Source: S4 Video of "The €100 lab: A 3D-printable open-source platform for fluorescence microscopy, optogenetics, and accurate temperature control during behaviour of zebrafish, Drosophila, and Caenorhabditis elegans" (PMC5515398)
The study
The authors built FlyPi, a low-cost 3D-printed device with a Raspberry Pi colour camera and Arduino-controlled modules, and tested it for microscopy, behaviour, optogenetics and temperature control in small animals.

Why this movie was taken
It is an extra example for the fluorescence module. It shows several zebrafish eggs in one field, expressing the GFP-based calcium sensor GCaMP5 (green) in all neurons; the exact line and age are not given for this movie (a larva in the related figure is HuC:GCaMP5G). The module uses a 410 nm LED angled at 45° and theatre-lighting filters. The meaning of the blue signal is not stated; it may be excitation light reaching the colour camera. Green outside neurons need not be GCaMP5. It is widefield, without optical sectioning. Single panel, 325 frames. The methods give 42 Hz for all video, but no clock or scale bar is visible in the frames supplied.

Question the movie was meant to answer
What can this low-cost fluorescence setup show in live zebrafish eggs carrying a neuronal GCaMP5 reporter?

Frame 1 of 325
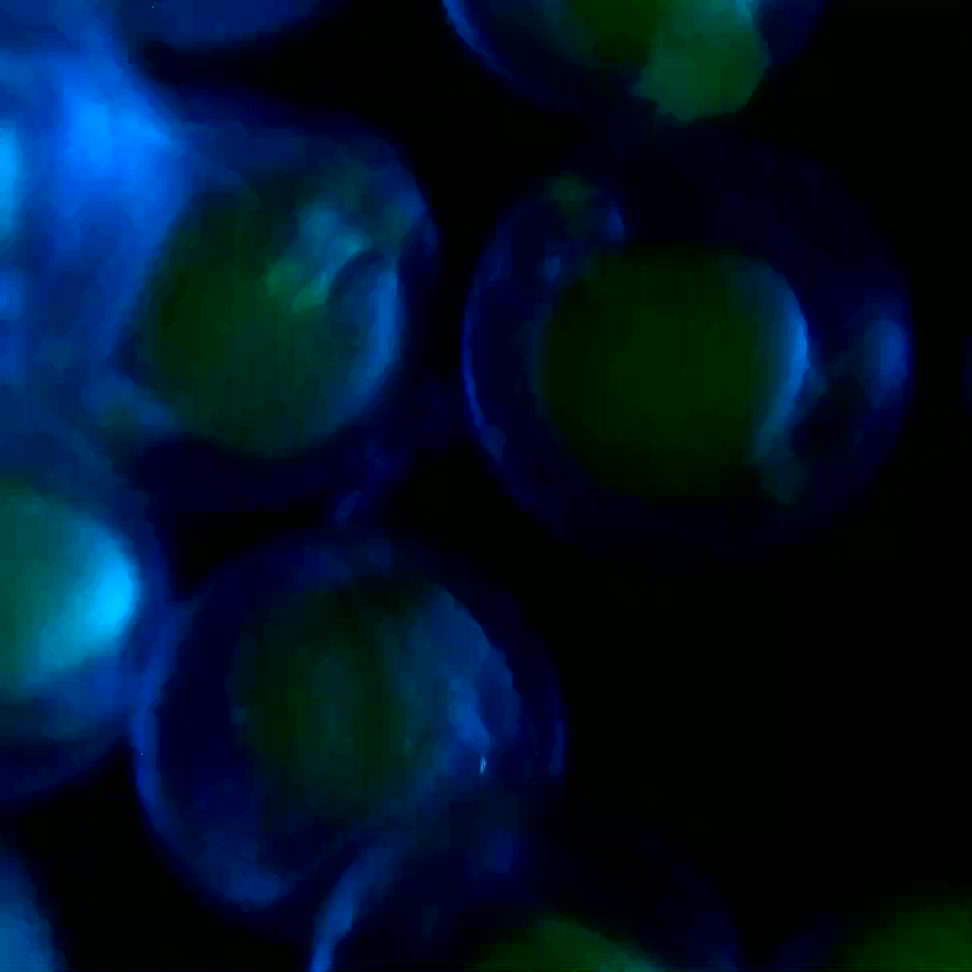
These are zebrafish embryos developing inside their chorions, the clear egg shells, each living on a large yolk and surrounded by fluid that leaves room to move. Their neurons carry GCaMP5, whose fluorescence rises when calcium enters an active cell. In zebrafish generally, spinal motor circuits begin firing at about 17 hours, before the brain directs movement, and the trunk coils spontaneously for roughly the next ten hours. The movie tests whether simple optics can reveal the reporter, and perhaps such behaviour, in whole eggs. Excitation near 410 nm is a limit, because GCaMPs respond only weakly to calcium there, so brightness may mark where the sensor is more than when neurons fire.

Here the embryos appear to be past early cleavage and gastrulation: in the egg with the clearest outline, body tissue curves around the round yolk and ends in a lobe set off from it, suggesting an axis roughly a day old. In its neighbour, a brighter patch in the reporter channel lies over the yolk edge, possibly head neurons. The diffuse yolk glow is more likely autofluorescence, and scattered excitation probably outlines the chorions and body surfaces. One frame cannot show whether any neuron is active or any embryo is moving.

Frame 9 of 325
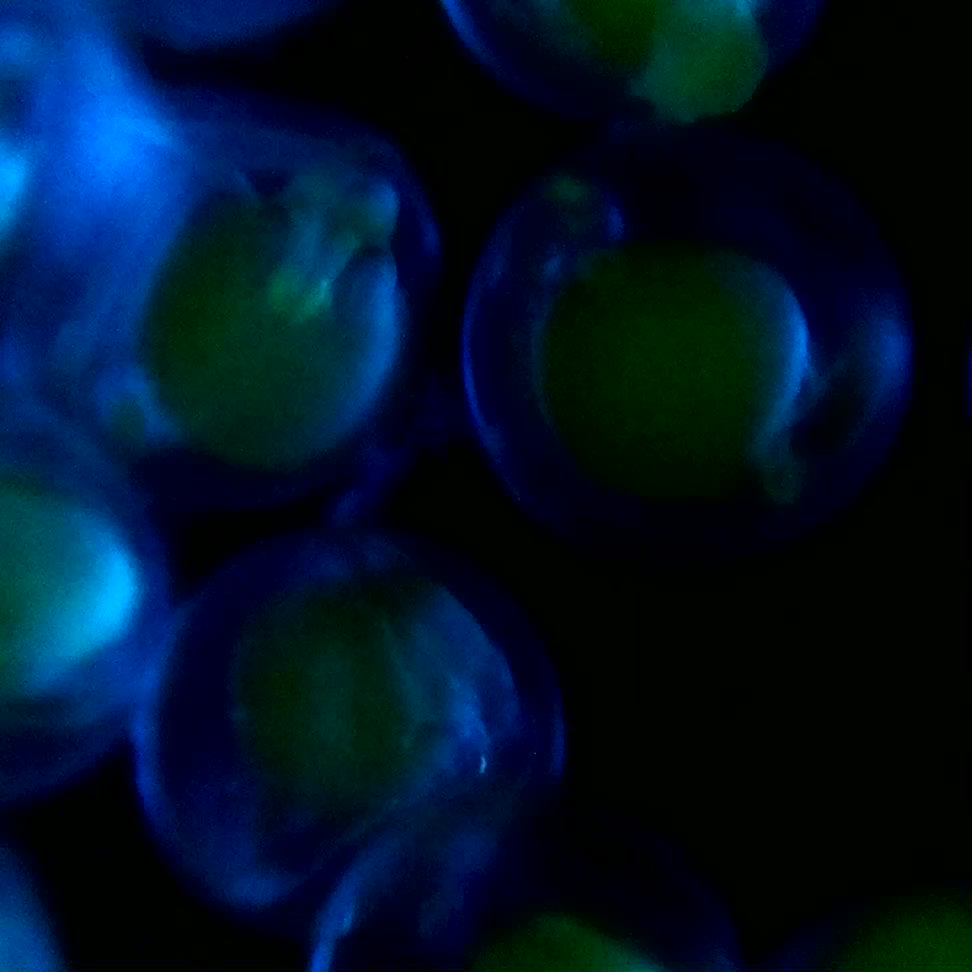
One embryo, the one with the bright reporter patch over its yolk, has probably begun a brief body contraction while its clearest neighbours stay still. Its tissue holds nearly steady until about frame 6, then shifts in the last few frames, within about a tenth of a second if the 42 Hz rate applies. Head and yolk move together: the head draws back from the chorion it was touching, opening a dark, fluid-filled gap there, and the yolk slides the same way by a similar amount. A dark curved area between head and yolk was already present and turns with them. Because neighbouring eggs keep their positions, a stage shift is unlikely; some of the added sharpness everywhere is video compression settling.

Such speed fits muscle rather than growth. In zebrafish of about this age, electrically coupled spinal neurons drive motor neurons on one side, and the trunk muscle they excite bends the body (PMC8492062). Here that drive is inferred: the patch brightens slightly as it turns, but in the excitation-like signal too, so it does not yet report neuronal firing.

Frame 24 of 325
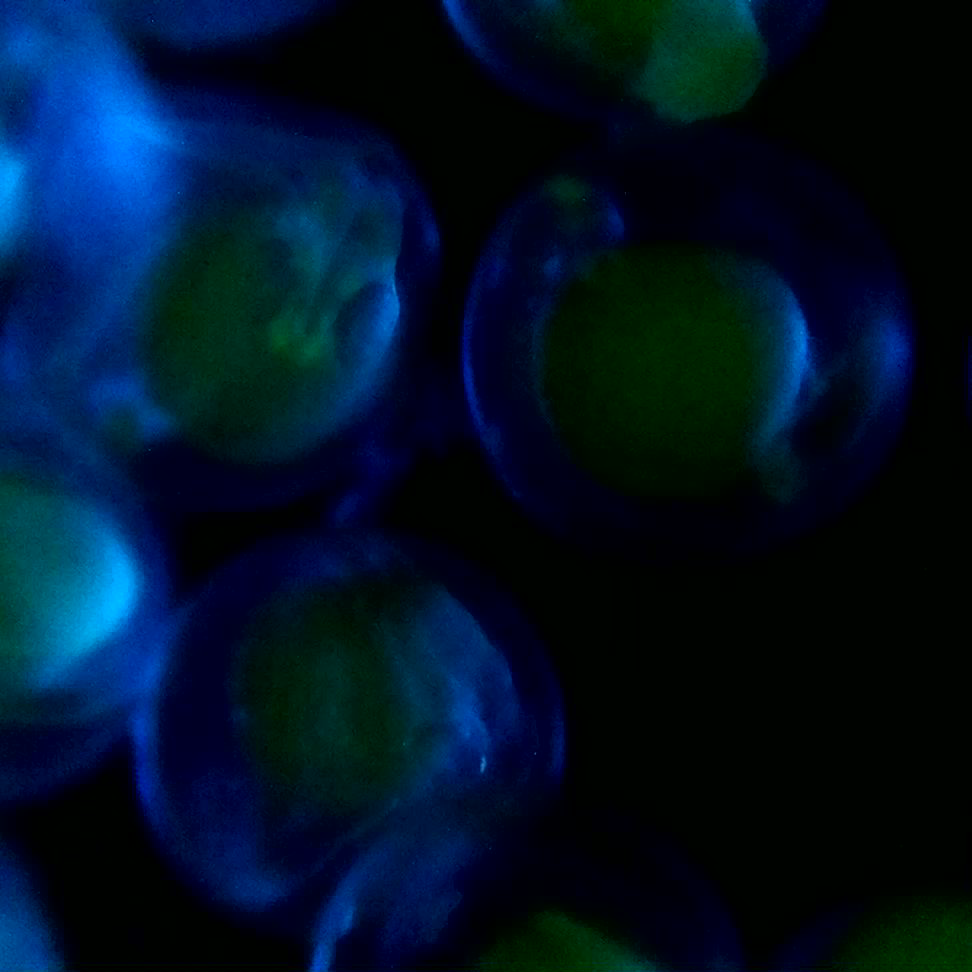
The embryo carries its contraction through and then holds the new posture. Its head tissue swings across the yolk until about frame 17 (roughly 0.2 seconds if 42 Hz applies), then stays nearly still, while the clearest neighbour does not move. A quick bend followed by a hold fits a spontaneous coil, in which muscle on one side stays contracted briefly before relaxing; relaxation has not visibly begun. The bending trunk itself is not clearly resolved, so the head is probably being carried by it.

The turn separates the reporter patch into two small, side-by-side spots, suggesting a bilateral pair of early neuron clusters, perhaps in the forebrain or olfactory region. The dark curved area between head and yolk now has a rounded outline and could be an eye cup, though a fold against the yolk remains possible. The spots look dimmer as they separate, in the excitation-like signal as well, which turning or defocus can explain, so there is still no evidence of a calcium transient.

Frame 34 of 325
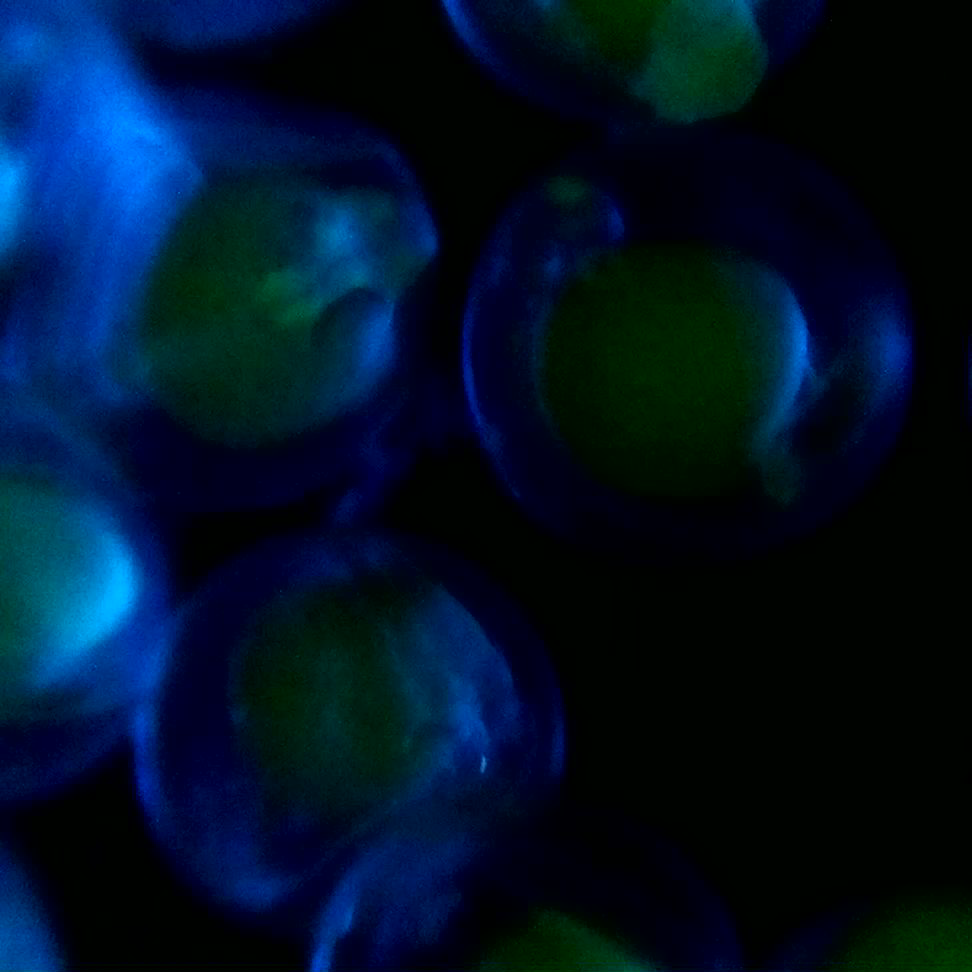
The same embryo leaves its held posture and moves again, so the hold was a pause. It barely moves until about frame 27, then its head and yolk shift together through frame 34, roughly 0.17 seconds at 42 Hz, with head tissue pushing against the chorion. The paired spots stay separate as they turn, so this does not look like a simple return to the starting pose. That favours a second bend, perhaps from muscle on the opposite side, over passive relaxation alone. In zebrafish near one day old, paired left-right coils are known, but the side of contraction is not resolved here. The small lobe beyond the yolk, possibly the tail tip, disappears from its place as a curved edge appears along that side, which would fit the trunk or tail sweeping past.

The dark rounded structure moves with the head and keeps its outline, strengthening the eye-cup reading. Nearby head tissue brightens as it turns, more likely from changed scatter or focus than neuronal calcium.

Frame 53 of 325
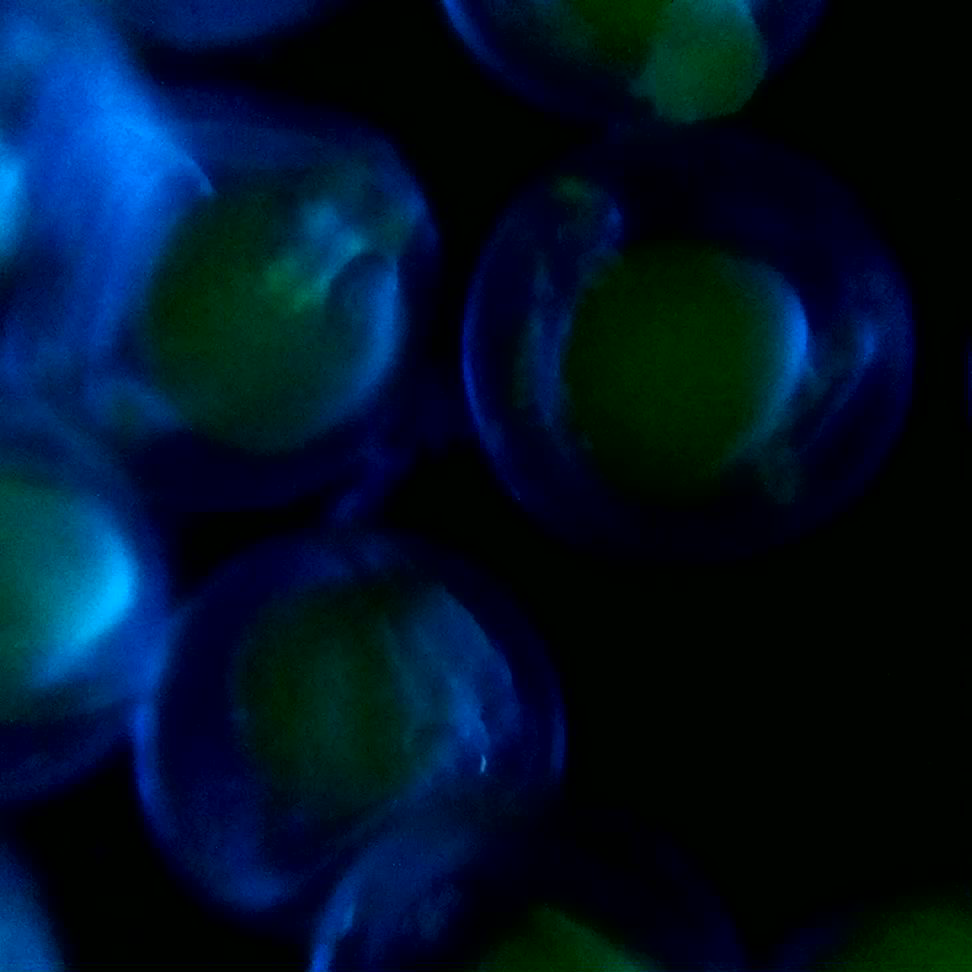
A second embryo now moves: the clearest neighbour, still until about frame 47, shifts within the next few frames while its chorion stays put. A band of body tissue appears between its yolk and chorion, and the adjacent yolk edge retreats as the opposite edge stays almost fixed. The trunk is probably rolling or bending against the yolk as its muscle contracts, which would fit its own spontaneous coil. Its onset comes after the first embryo has largely settled, consistent with each spinal circuit keeping its own rhythm, though one pair of events cannot exclude a mechanical trigger.

A faint reporter-channel streak runs along the exposed band, possibly labelled neurons of the neural tube. Because it appears with the movement, new orientation explains it as well as calcium does.

The first embryo swings back by about frame 45 and comes to rest in almost exactly the posture it had in frame 1. Its second movement therefore carried it past rest and then released it, as a weaker opposite bend followed by relaxation would; elastic overshoot is the alternative. The small lobe beyond its yolk, possibly the tail tip, reappears in its old place. The eye-cup-like structure and paired spots persist without a clear transient.

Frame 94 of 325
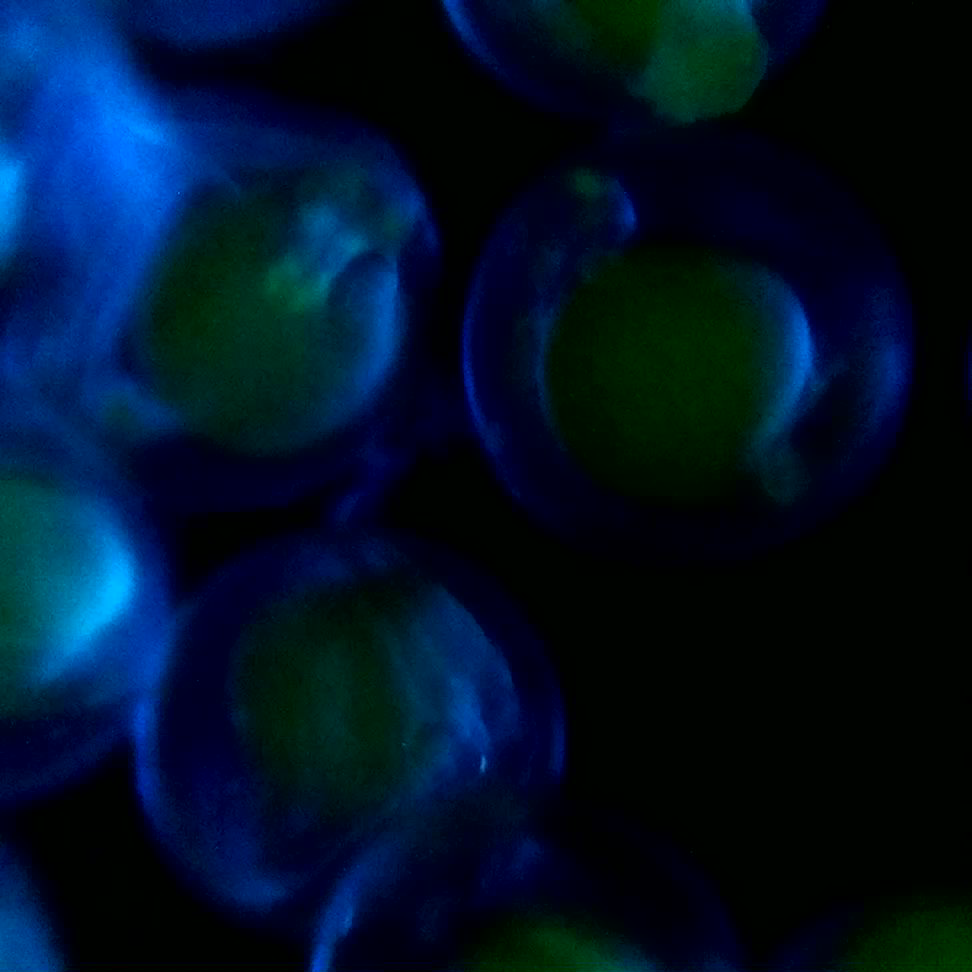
The second embryo holds its bent posture for a few frames, then releases it. From about frame 57 its far-side tissue swings along the chorion, and the yolk edge beside the exposed body band moves back outward with it, quickly until about frame 62 and then more slowly until about frame 70. This fits a coil whose trunk muscle relaxes after about half a second at 42 Hz, although a weaker opposite bend could look similar. The faint reporter-channel streak fades as the band narrows, favouring changing exposure of labelled tissue over a calcium transient. A compact patch persists on the rounded end, probably a neuron cluster if that end is the head.

A third embryo, in the egg at the lower border, coils from about frame 63. Hazy tissue lying along its border with the central egg lifts off, and by frame 66, less than 0.1 seconds later, sits as a compact piece over its yolk, so this tissue is probably its own trunk or tail. It spreads out by frame 73, then drifts back toward the border through frame 94, much more slowly than it left. Its central neighbour stays still despite lying against it, supporting internally driven movement. The first embryo's paired spots hold steady, though the bright tissue bordering its yolk changes shape; which embryo that tissue belongs to is unclear.

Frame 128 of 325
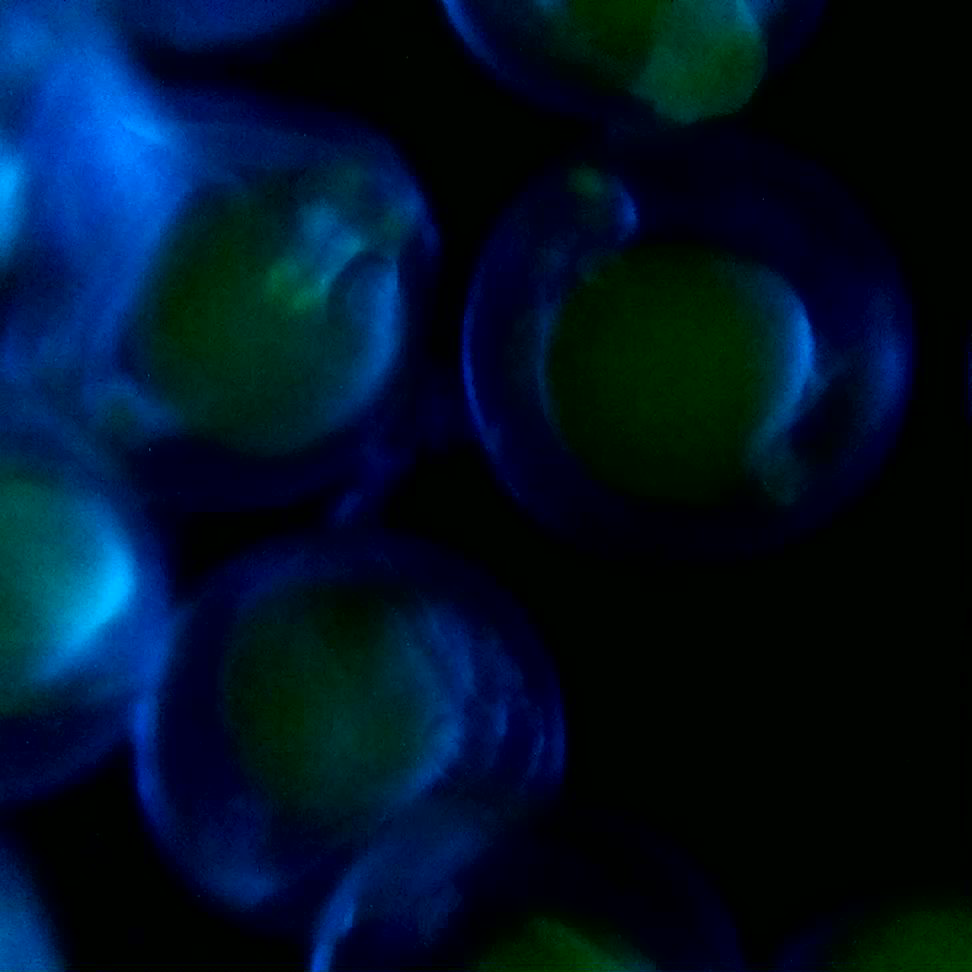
The embryo in the central lower egg, quiet until now, has probably begun its own coil. Its body tissue keeps its position through frame 122, then within six frames (about 0.14 seconds at 42 Hz) it swings away from the yolk face and toward the chorion, uncovering more of the yolk, which also shifts slightly, while the chorion stays put. So fast a start after a long rest fits a burst of spinal motor drive contracting trunk muscle, though neither is seen directly. Narrow, repeated curved edges now lie in the displaced tissue. They could be segmented trunk muscle, but motion smear could produce them too.

The third embryo, lying against it, does not coil again here. Its displaced tissue goes on drifting back and by about frame 122 has nearly regained its place along their shared border, a slow return that fits relaxation and elastic recoil. Its last fast movement ended about 1.2 seconds before the central embryo started, so the two seem to act independently, although gentle contact cannot be excluded. An embryo mostly hidden at the upper border, in the egg touching the second, makes a small quick roll at about frames 109 to 115.

The first two embryos rest in their settled postures, and their reporter patches show no clear transient. The moving embryo also shows no distinct neuronal GCaMP5 signal, so this remains a record of behaviour, not of neuronal calcium.

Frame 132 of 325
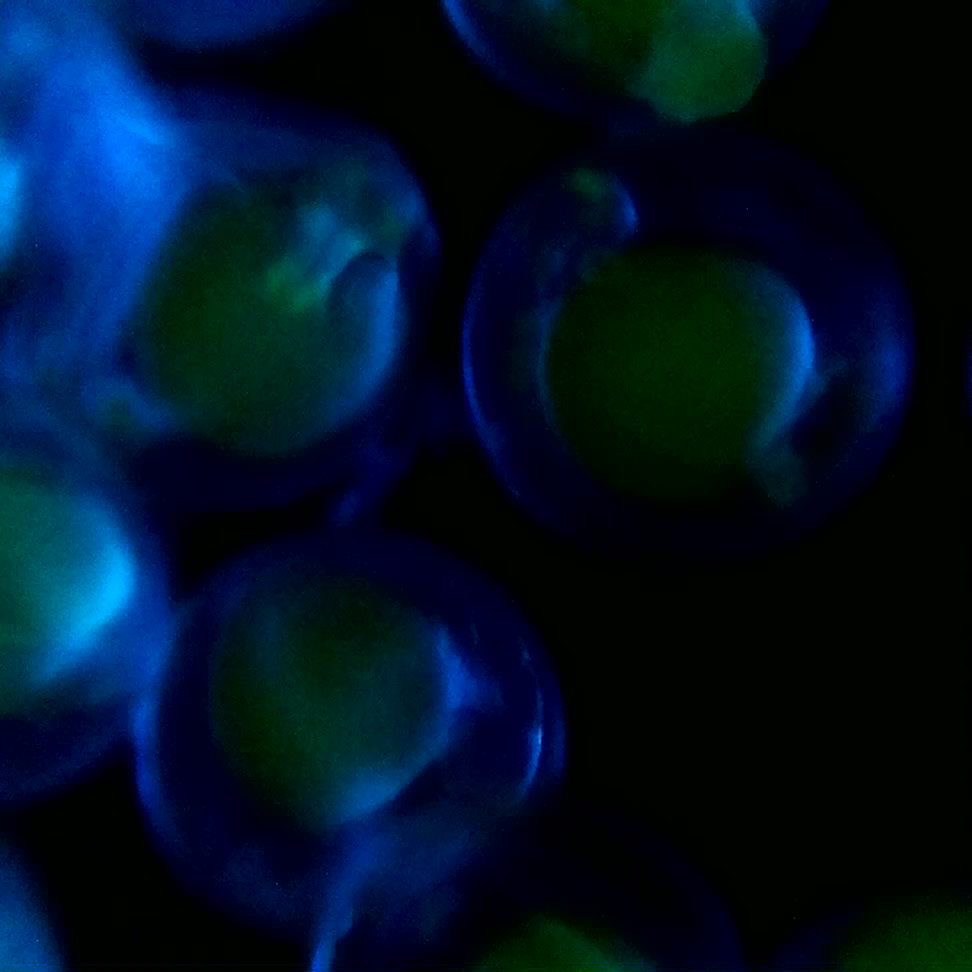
The central lower embryo continues its coil, turning its whole body within the chorion as well as bending its trunk. Over about 0.1 seconds at 42 Hz, the tissue beside its yolk clears away and leaves a mostly dark, fluid-filled space, with one small patch of tissue still against the yolk. The yolk shifts the opposite way and its lower end becomes more pointed, while the chorion stays put. Contracting trunk muscle would roll the soft yolk like this, because the surrounding fluid offers little resistance. The point could be yolk squeezed by the bend, or the tapering posterior yolk turning into view.

The repeated curved edges break up as the tissue leaves, weakening my muscle-segment reading; motion smear or passing folds are now at least as likely. Tissue on the far lower side also slides toward the third embryo's egg and fades, perhaps the trunk or tail sweeping round.

The yolk margin brightens as it turns, which fits scatter better than calcium. The first two embryos stay at rest.

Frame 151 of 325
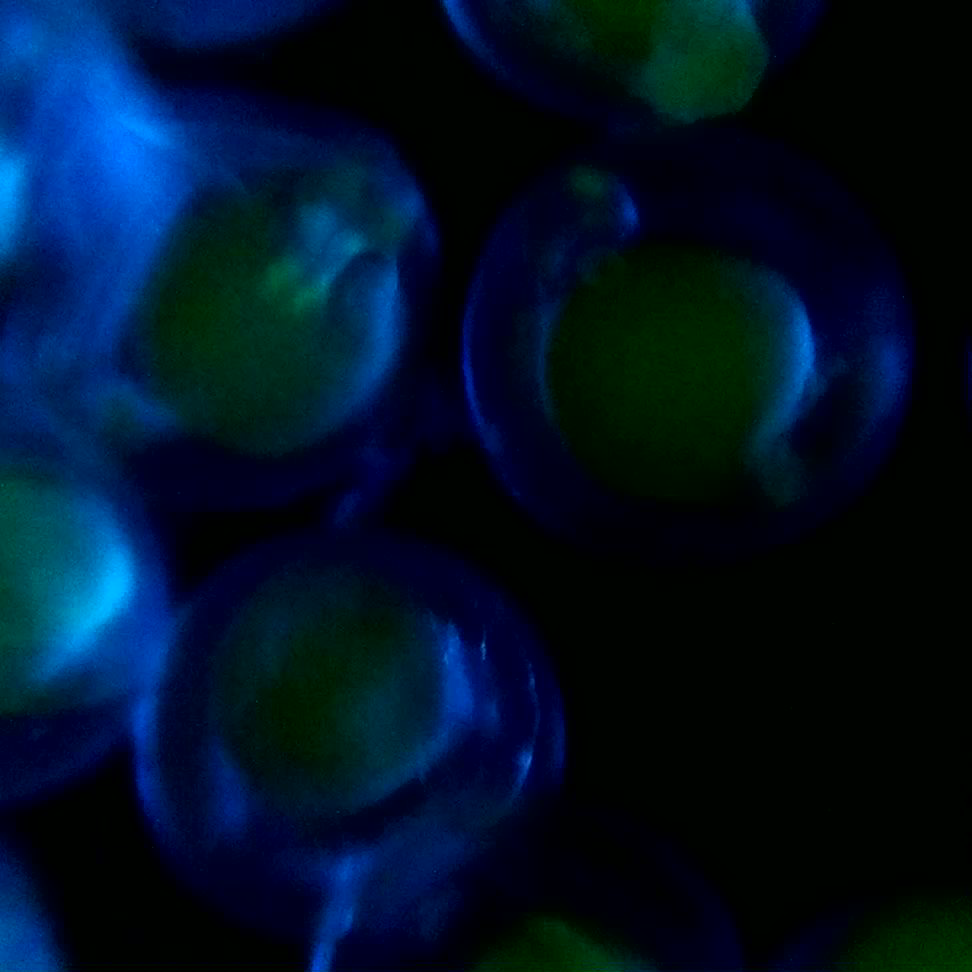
The central lower embryo finishes the fast part of its coil and begins to settle, with its body now lying differently around the yolk. The yolk's pointed end rounds off by frame 138, about 0.14 seconds at 42 Hz, as a faint band of tissue sweeps beneath it. A dark, fluid-filled gap then opens along that side by frame 145, and tissue gathers at the yolk's far lower flank through frame 151. This is probably trunk or tail carried round by muscle contraction, though relaxation after the first bend could also swing it there.

Such quick rounding suits a soft yolk sprung back after squeezing, but rotation of a tapered yolk out of view remains possible. The tissue patch beside the yolk broadens and then holds, so the body is not simply retracing its path to the resting pose.

The first two embryos stay still, and their reporter patches show no clear transient. Again, the reporter marks labelled tissue without revealing the spinal firing presumed to drive the coil.

